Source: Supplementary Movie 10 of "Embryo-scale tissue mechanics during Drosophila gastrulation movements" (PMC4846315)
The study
The authors film whole living Drosophila embryos in early gastrulation with a multiview light-sheet microscope, immobilise chosen groups of cells with an infrared laser, and ask how tissues in different parts of the embryo affect one another.

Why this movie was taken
It tests holding tissue on one side only. A femtosecond infrared laser cauterised a line of about 80 µm, parallel to the head-tail axis, in the right ventro-lateral epithelium; this can fix cells to the immobile vitelline membrane around the embryo. The treated region is very bright. Cell membranes are labelled with Gap43::mCherry (grey). The view is the embryo surface unrolled into a flat sheet, cropped: the head-tail axis runs horizontally, the circumference vertically. Labels: LL, lateral left; V, ventral; LR, the right lateral side. Blue and green dots appear to mark one tracked cell on each side. The dashed white and orange lines are not explained in the caption. Data sets were typically taken every 15-20 s; this movie's exact interval and scale are not given.

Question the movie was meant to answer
How do the left, right and ventral tissues behave when part of one side is held in place?

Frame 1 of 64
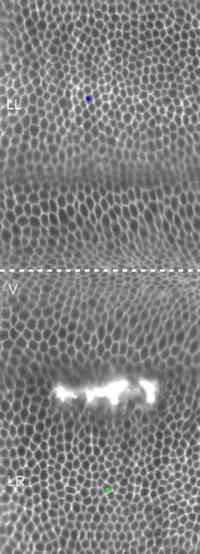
This is the blastoderm of a *Drosophila* embryo, a single epithelial sheet wrapped around the yolk inside a stiff vitelline membrane. From other work, ventral cells specified as mesoderm by Twist and Snail contract apical actomyosin. Their adherens junctions transmit that tension across the sheet, and the mesoderm folds inward as the ventral furrow. The lateral ectoderm on both flanks is normally drawn toward the ventral midline to cover the space left behind. Here cautery was used to tether one flank to the vitelline membrane, testing whether the furrow can still form, whether the free side compensates, and whether the midline shifts.

Gap43::mCherry outlines a continuous sheet that has not yet folded. Apical constriction has probably begun, because cells near the presumed ventral midline (dashed line) have small, crowded apices, while those flanking them are larger and many are elongated toward it. That shape fits passive stretching by contracting neighbours, though one frame cannot prove tension. Lateral cells on both sides, including the two tracked ones, remain small and roughly isotropic. The very bright cauterised strip lies between the ventral tissue and the right tracked cell, with intact cells beyond both its ends. Whether it truly anchors the tissue can only be judged from later movement.

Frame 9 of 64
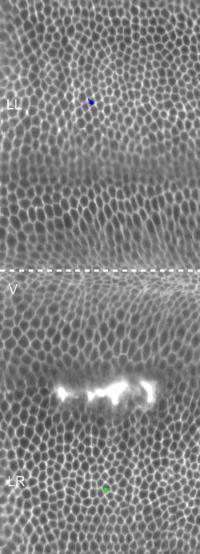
The ventral cells continue to constrict their apices, and the sheet gives way on both sides of them, more on the free side. Near the midline the apices are narrower and more crowded, most strongly toward one end of the field, while cells flanking them have stretched further toward it. No open furrow is visible yet.

Left ectoderm is already moving ventrally: rows of larger ventro-lateral cells advance by up to about one cell width, its tracked cell by about half, and new cells emerge from the blurred band, a fixed imaging zone they pass through. On the treated side, cells between the mesoderm and the level of the strip are also drawn toward the midline, about half as far, and most toward the end where constriction is most advanced. The strip itself has not moved, and the right tracked cell beyond it has barely shifted. This is the first support for real anchorage: the pull reaches toward the strip but does not carry the tissue behind it.

The most crowded apices now lie mostly on the treated side of the dashed line. Probably the contracting mesoderm pulls both ways and begins drifting toward the flank that yields less.

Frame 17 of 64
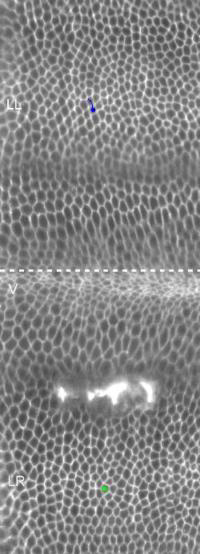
The mesoderm keeps constricting, and its band of crowded apices, brighter because more Gap43-labelled membrane is packed into each area, now lies clearly on the treated side of the dashed line. No open furrow is visible yet. Constriction remains most advanced toward one end of the field.

The left ectoderm supplies most of the movement and is speeding up: its tracked cell covers more ground in the second half of this interval than in the first, and ventro-lateral rows advance with it. The cauterised strip stays fixed and the right tracked cell has hardly moved, which strengthens the case for anchorage and argues against the whole embryo rolling.

Cells between the mesoderm and the strip remain elongated toward the midline, but that gap narrows slightly as the band approaches. Probably these cells carry tension to a fixed point, so contraction reels in the free flank and mesoderm together. The faster left movement may reflect rising mesodermal tension or the start of inward bending; surface views cannot separate these.

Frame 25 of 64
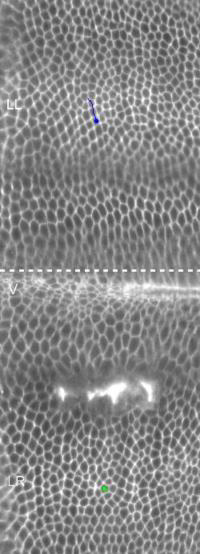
The mesoderm has begun to fold inward, so tethering one flank has not blocked furrow initiation. At the end of the field where constriction was most advanced, the crowded apices resolve late in the interval into two parallel, membrane-bright edges with a narrow darker cleft between them, probably the lips of the ventral furrow. Toward the other end, the mesoderm is still a mesh of small, irregular apices, so folding is spreading or maturing unevenly along the axis.

The furrow forms on the treated side of the dashed line, while the strip and the right tracked cell stay put. The left tracked cell moves slowly at first, then faster as the cleft appears, covering about as much ground as in all the earlier frames. Stretched left ventro-lateral cells now reach the dashed line. This timing suggests that tissue entering the fold is now drawing in the free flank, adding to apical shortening, although rising contractile tension could also contribute.

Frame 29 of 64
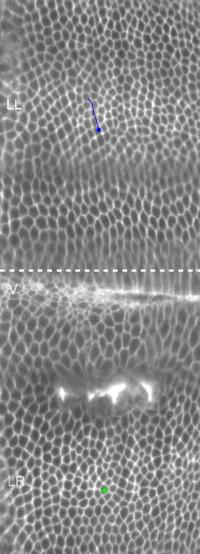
The ventral furrow is deepening and spreading along the axis. The cleft now reaches into mesoderm that was only a mesh of crowded apices, and its dark gap has become clearer. At the more advanced end, the two membrane-bright lips have converged into a single line, suggesting that mesodermal cells there have passed below the surface and ectoderm from the two flanks is meeting over them. This surface view cannot show how deep they are.

The left ectoderm keeps feeding toward the fold: its tracked cell moves steadily, at about the speed it reached as the cleft appeared. The furrow itself shifts further toward the anchor, most where folding is most advanced. The strip is fixed, and the right tracked cell does not follow; if anything it drifts very slightly away from the midline.

The treated flank is not uniformly held, however. Just beyond the strip's end, on the side where folding is most advanced, right ectoderm slides ventrally past the strip by about half a cell width in this interval, while left tissue at the same level covers more than a cell width. Cells between furrow and anchor remain drawn out toward the fold. The restraint is therefore local: tissue in front of the strip stretches, tissue beside it partly follows, and the free flank supplies most of the displacement.

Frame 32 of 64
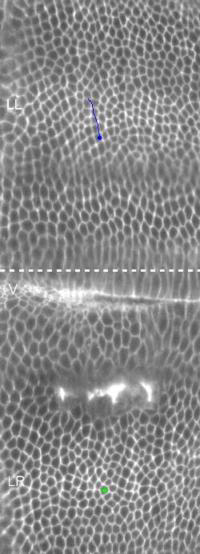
The ventral furrow is closing progressively along the axis. The single membrane-bright line where the two lips meet has lengthened from the advanced end, and the open cleft ahead of it now reaches further into the crowded mesoderm. At the lagging end, small apices are condensing into a denser, brighter band, as expected just before folding.

The left tracked cell moves ventrally in every frame, perhaps slightly faster at the end, and covers clearly more ground than the seam's small shift toward the anchor. The left flank is therefore not just travelling with the furrow: tissue between them must be shortening or, more probably, passing into the fold. Internalisation looks lopsided. Stretched left cells already abut their lip, while a band of small apices, now thinner, still lines the treated side, so mesoderm there probably enters later against the tether.

The strip and right tracked cell remain essentially still, so anchorage holds even as the furrow closes.

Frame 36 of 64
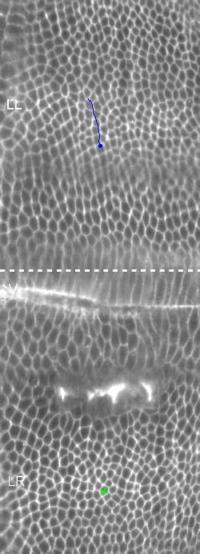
The lagging mesoderm is now being folded in, and the ventral furrow is nearing closure along this stretch. At the end that was still a broad mesh of crowded apices, the left lip has sharpened into a continuous membrane-bright edge, while the small apices remaining on the treated side have thinned to a narrow strip. The single seam lengthens as the open cleft ahead of it shortens.

The left tracked cell keeps moving ventrally at a roughly steady pace. The seam at the advanced end also moves toward the anchor, covering a good part of the same distance, so more of the left flank's movement now goes into carrying the furrow sideways. The strip is still fixed and the right tracked cell nearly so, so the tissue between seam and strip has narrowed. Probably its remaining mesoderm is entering the fold, although apical shortening could contribute. The most drawn-out cells on this side lie near and beyond the strip's advanced end, perhaps reflecting earlier folding there rather than tethering alone.

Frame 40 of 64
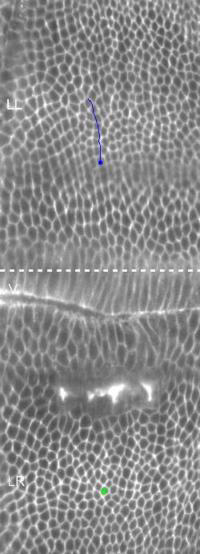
The mesoderm along this stretch has now almost entirely left the surface. The last strip of small apices on the treated side has all but disappeared, and large ectodermal cells there now abut the cleft directly. At the lagging end, a narrow dark gap still separates the two flanks, so sealing is incomplete.

The free flank is moving at its fastest so far. The left tracked cell advances nearly two cell widths, about twice the ground of the previous interval, and its neighbours hold the high pace they had reached. Its advance eases in the last two frames, as would fit a pull that weakens once most mesoderm is inside.

The furrow line now bows toward the anchor, reaching furthest opposite the middle of the strip, while the advanced end shifts little. The two ends of the strip differ. Beyond the advanced end, right ectoderm has slid ventrally past the strip by about three cell widths since the start. Beyond the lagging end, treated-flank tissue has not come ventrally and has even moved slightly away. Yielding of the right flank therefore helps shape one arm of the bow. On the other arm, the bend sits where open cleft meets closed seam, so late folding probably contributes. Cells between seam and strip remain stretched and fan toward the bend, while the strip and right tracked cell stay fixed.

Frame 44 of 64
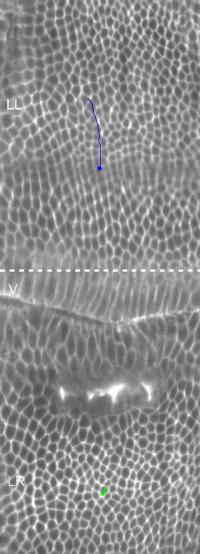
With almost all the mesoderm off the surface, the furrow now drifts sideways more than it takes in free-flank tissue. The left tracked cell keeps moving ventrally, more slowly than in the previous interval, although neighbouring left tissue loses little of its pace. Its total shift roughly matches that of the seam opposite it, so little left tissue seems to be entering the fold here. Instead, the strip of surface tissue between seam and anchor narrows, probably because right ectoderm shortens as its stretch relaxes or is drawn over the lip.

The bend in the furrow sharpens into a V, moving toward the anchor and slightly toward the advanced end, while the seam at either side shifts less. The junction between cleft and closed seam travels with it, so sealing does not visibly advance, although the cleft at the lagging end is slightly thinner. The uneven folding noted earlier therefore remains a possible cause of the bend, alongside tethering.

The strip stays fixed, and the right tracked cell makes only a tiny, oblique shift.

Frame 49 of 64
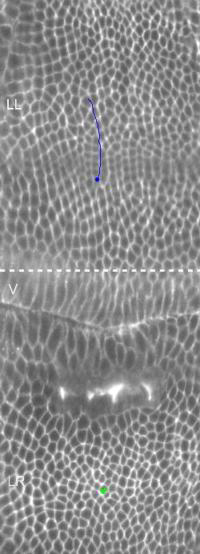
The furrow is finishing its closure, and the free flank has not slowed. The left tracked cell advances by more than a cell width in this interval, at a pace equal to or above the previous one, and its neighbours move with it. It covers clearly more ground than the seam's shift toward the anchor. Unlike the previous interval, then, left tissue between them is shortening again or slipping over the lip. Left ventro-lateral cells look somewhat less drawn out, so relaxation of their earlier stretch probably contributes.

At the lagging end the dark cleft thins further as its lips approach. The seam there moves toward the anchor about as far as the bend does, while the advanced end hardly shifts, so the bend deepens relative to that end. This fits late folding at the lagging end helping to shape the furrow line, alongside tethering.

The left tracked cell also veers slightly toward the lagging end. A thin membrane-bright crease now lies in the left flank at that edge, where the cephalic furrow forms in an untreated embryo of the same study shown in the same layout. The lagging end therefore probably faces the head. Left tissue near the crease veers the same way, but tissue toward the other end does not, so a local pull toward the head fold is likelier than germband extension, which from other work carries trunk ectoderm toward the tail. The strip and right tracked cell remain fixed.

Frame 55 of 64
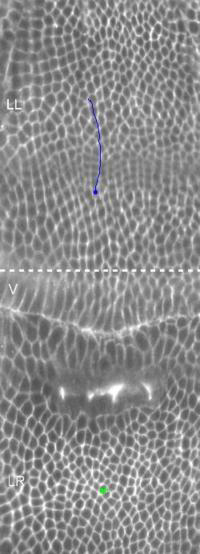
The two flanks have now met along the whole visible midline. At the lagging end the dark cleft has become a single membrane-bright seam, as expected once the mesoderm is inside and ectoderm joins over it. The bend rounds from a V into a shallow curve, with a patch of small, bright, crowded apices at its lowest point, perhaps mesectoderm or the last mesoderm reaching the midline.

The free flank keeps feeding in ventrally at a steady pace, although its neighbours on either side have begun to slow. The tracked cell covers more than twice the seam's shift toward the anchor. The left cells beside the seam have become shorter and less drawn out, so relaxation of earlier stretch probably absorbs much of the difference, although some tissue may still slip into the fold.

The left tracked cell continues to veer toward the head end, as does tissue nearer the crease there, which is now a sharper line. Tissue further toward the tail does not veer this way. That gradient supports a pull associated with the cephalic furrow rather than a flow of the whole flank. The strip and right tracked cell remain fixed, so the tether outlasts furrow closure.

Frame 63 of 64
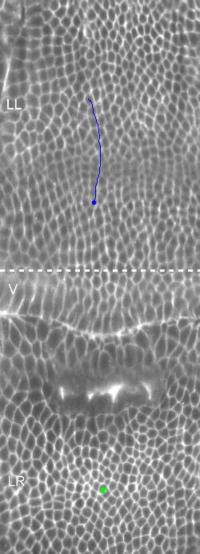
With the furrow closed, the sheet is mostly relaxing. The seam opposite the strip has almost stopped moving, but at the late-closing end it still shifts toward the anchor, so the bend flattens slightly. Its crowded apices merge into a smoother line. The left tracked cell advances ventrally at about half its earlier pace, well beyond the seam's small shift at the bend. Left cells by the seam keep becoming rounder, as do some cells between seam and strip, probably as contractile pull fades. Some tissue could still slip beneath the surface.

The axial veer of the tracked cell is now very slight, but tissue closer to the head crease still edges toward it while the tail-ward part of the flank edges the other way. The flank is therefore lengthening a little along the axis. Early germband extension could contribute to the tail-ward part, though the shift is too small to show it.

The strip and right tracked cell stay put to the end. One-sided tethering therefore did not stop mesoderm internalisation in this embryo: the free flank supplied most of the movement, with a smaller contribution from right ectoderm beyond the strip's tail end, and closure occurred off-centre, toward the anchor.

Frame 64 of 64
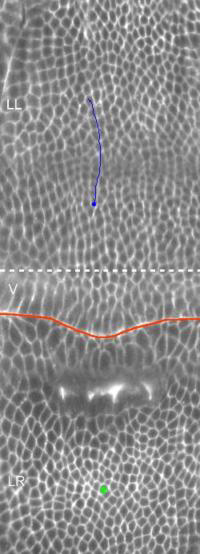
The sheet has almost come to rest: the left tracked cell creeps a little further ventrally, its lateral neighbours move with it without visibly exchanging places, and the strip and right tracked cell stay put.

The line newly drawn over the seam shows where the furrow ended up. In two untreated embryos of the same study, the dashed line is the predicted midline and the drawn line the actual one. By that convention the whole visible furrow lies toward the anchor, about five cell widths off at the ends of the field and about seven opposite the middle of the strip; the crowded mesoderm began within about one cell width of the line. The bend has outlasted closure along the full stretch, so local tethering is its likelier main cause. The smaller offset at the ends has different causes: toward the tail, right ectoderm slid past the strip and met the furrow partway, whereas toward the head the right flank did not advance and the left flank advanced less.

The left cell's total path slightly exceeds the strip's length, about eleven to twelve cell widths, while the right cell shows almost none. In those untreated embryos, tracked lateral cells advanced about four to nine cell widths by the end of filming, except one that barely moved, and there too the seam bent toward the flank that lagged. Mesoderm contraction probably pulled on both flanks, with the asymmetry set by which could yield.

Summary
In the *Drosophila* blastoderm, ventral mesoderm constricts its apices and folds inward. Junctions carry that pull into the lateral ectoderm, which normally approaches from both flanks. Here one flank was cauterised. Times are frame numbers; at 15–20 s per frame the movie would span roughly 16–21 minutes.

In frame 1 the Gap43-outlined sheet was unfolded, with small ventral apices flanked by elongated cells. By frame 17 the crowded apices lay on the treated side of the dashed line, while left ectoderm advanced. A cleft appeared by frame 25 at the tail-ward end of the field and spread toward the head. The free flank moved fastest around frames 32–40. By frame 40 almost all mesoderm had left the surface, and by frame 55 the flanks met along the whole visible midline. The seam bowed toward the cauterised strip and kept that bend to frame 64. Left ventro-lateral cells stretched strongly, then shortened. The left tracked cell travelled slightly more than the strip's length; the strip and right tracked cell barely moved. Right ectoderm beyond the strip's tail-ward end did advance, by about three cell widths.

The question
The movie answers this well at the level of tissue movement. With part of the right side held, the mesoderm still internalised and the left flank supplied most of the movement. The furrow closed off-centre, toward the anchor. Frames 1, 25, 36 and 49 show the left cell advancing past a fixed strip and a nearly still right cell; frame 64 shows the displaced, curved seam. Ventral tissue therefore does not need equal contributions from both flanks. It does need one to yield: in the study's embryo cauterised on both sides (Movie 14), mesoderm between the strips stayed at the surface until one strip detached, and a later paper reports that anchoring lateral ectoderm blocks invagination (PMC9081377). The left cell moved about eleven to twelve cell widths, more than lateral cells in two untreated embryos (about four to nine; Movies 12 and 13). This suggests compensation, but the movies stop at different stages and the cells start at different positions. Force was not measured, and this is one treated embryo.

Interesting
1. The furrow follows the difference between flanks, locally. The seam is offset most opposite the strip's middle, and right tissue slides past the strip's tail-ward end (frames 25–64). An untreated embryo in which one lateral cell barely moved also has a seam bent toward that side (Movie 13). I am fairly confident that uneven yielding sets the bend. Varying the cautery length and measuring seam curvature would test how far the restraint spreads.

2. The left flank makes about a quarter of its journey after frame 49, when closure is nearly done, while the stretched cells beside the seam shorten. Stored elastic strain may pull lateral tissue ventrally. Active contraction is possible, because the study's Movie 5 caption reports Myosin-II accumulating in lateral cells before and during their movement; continued internalisation is another option. Cell tracking in cross-section, myosin imaging and laser cuts across those cells would separate these.

3. Sealing runs from the tail-ward to the head-ward edge of the field over about 25 frames, roughly 6–9 minutes (frames 28–54). In other work, constriction is uniform along the axis and the furrow spreads from the embryo's middle toward the poles (PMC9187723), and in the untreated embryo of Movie 1 a comparable stretch sealed within about two minutes. The direction may therefore be normal while the long delay reflects resistance from the tether. Confidence is moderate, with one embryo on each side. Embryos with the cautery shifted along the axis, with labelled myosin, would test this.

